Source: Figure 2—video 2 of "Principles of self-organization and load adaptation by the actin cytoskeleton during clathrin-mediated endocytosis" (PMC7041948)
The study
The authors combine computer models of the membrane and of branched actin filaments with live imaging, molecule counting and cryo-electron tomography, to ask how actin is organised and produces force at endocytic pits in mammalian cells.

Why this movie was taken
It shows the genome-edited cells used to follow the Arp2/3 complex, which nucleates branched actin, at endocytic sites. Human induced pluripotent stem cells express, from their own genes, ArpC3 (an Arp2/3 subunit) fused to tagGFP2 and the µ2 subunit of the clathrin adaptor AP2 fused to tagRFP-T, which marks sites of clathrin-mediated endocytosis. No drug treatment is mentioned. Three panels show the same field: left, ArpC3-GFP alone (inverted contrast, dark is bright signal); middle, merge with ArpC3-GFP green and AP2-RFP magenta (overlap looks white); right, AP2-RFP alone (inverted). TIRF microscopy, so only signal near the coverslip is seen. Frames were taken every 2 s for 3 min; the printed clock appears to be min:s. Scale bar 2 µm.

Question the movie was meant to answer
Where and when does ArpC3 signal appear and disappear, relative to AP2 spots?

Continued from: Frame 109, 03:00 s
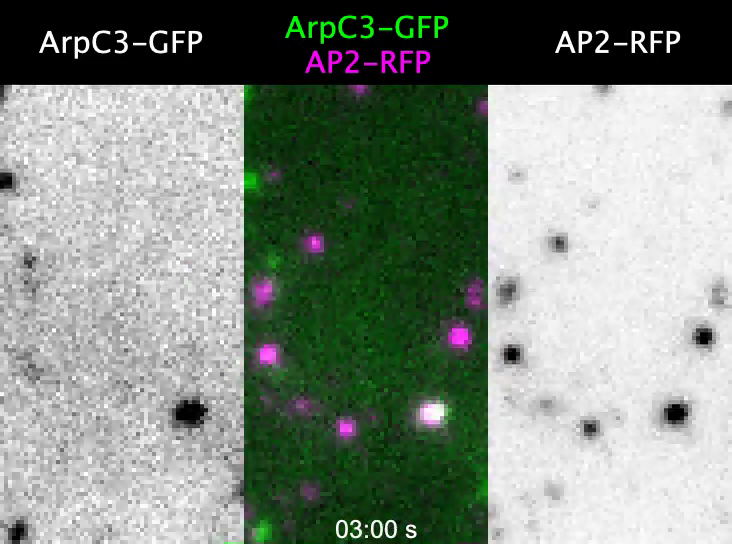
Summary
These stem cells internalize membrane through clathrin coats that mature out of step. AP2 marks coat assembly. In other work, Arp2/3 nucleates branched actin that helps pull pits inward. Here Arp2/3 visits about half of the clearly detected coats (17 of 31, against about 3 expected by chance), mostly as bursts of about 6–25 s that start well after AP2 is established. At one AP2-rich coat, ArpC3 rose at 12–18 s and was gone by about 0:38, as AP2 dropped to a dim remnant that was lost by 0:50. The brightest upper coat waited until 0:40, then lost ArpC3 by 0:54 and AP2 by 0:56. Similar endings followed near 1:30, 1:44–1:48 and 2:08, which fits internalization and uncoating, though scission is not visible. The largest opening coat lost about half of its AP2 with a first burst (0:10–0:28) and the rest with a second (1:24–1:36), as if pits budded from it in turn. Other coats lost AP2 without clear ArpC3, and some sites regrew AP2 in place (mid-field, 0:52–1:18). An edge-displaced network stayed strong for over 30 s beside a paired coat until about 1:20. The richest late coat, ArpC3-free at 1:46 and 2:28, held a dense network at 3:00, its outcome unseen.

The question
Partly answered. ArpC3 appears as compact spots on or beside established AP2 coats, usually late and transiently. It leaves before AP2 (by some 2 s at 0:54–0:56; by over 10 s at the mid-field coat, where ArpC3 was gone by 0:38 and AP2 ran down until 0:52), roughly with it (0:30–0:38; by 1:16; 2:42–2:50), or several seconds after it (1:26–1:36). The coat at 1:46 and 2:28, then 3:00, most clearly shows AP2 first and ArpC3 later. The order is not universal: in the lower pair one coat grew richer in AP2 as its ArpC3 left (1:30), several coats lost AP2 without distinct ArpC3 (the right paired domain at 0:54–1:02; the coat below the pair by 1:32), and some ArpC3 spots lacked AP2. Only a few sites are followed, many coats are still present at the end, weak ArpC3 may go undetected, and no marker identifies scission, so the movie cannot link each burst to internalization.

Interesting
First, Arp2/3 repeatedly occupies one edge of the paired domains (0:44–1:26) and shifts around the elongated coat (1:58–2:50). This could mean lopsided force on a stalled pit: in the same cell type, ArpC3 sits about 150 nm off the coat and favours stalled sites (PMC9217951). The offset here is nearer 0.3 µm and grows as the paired-domain network fades, so an unresolved neighbour is also likely. I am fairly sure of the offset, less of its meaning. Correlative electron tomography, with N-WASP imaged alongside, would test it.

Second, AP2 content does not set when Arp2/3 arrives: the richest coat waits about a minute, whereas a weak one bursts at 2:40. In fibroblasts, the amount of Arp3 recruited was also independent of coat size (PMC3062526). A local trigger, such as membrane tension, cargo or activator arrival, could decide. I am fairly sure of the pattern in these few sites. Many-site tracking with dynamin2 and N-WASP, plus osmotic shifts in tension, would test this.

Third, an AP2-free Arp2/3 band forms by 1:46, dips modestly near 2:00, is dense from 2:10 to 2:36 with Y-shaped arms near 2:10, and disperses by about 2:48. It may be a cell–cell contact whose actin competes with pits for Arp2/3. Its turnover is clear; its identity and any competition are guesses. Labelling membrane and E-cadherin, then locally inhibiting Arp2/3, would test both.

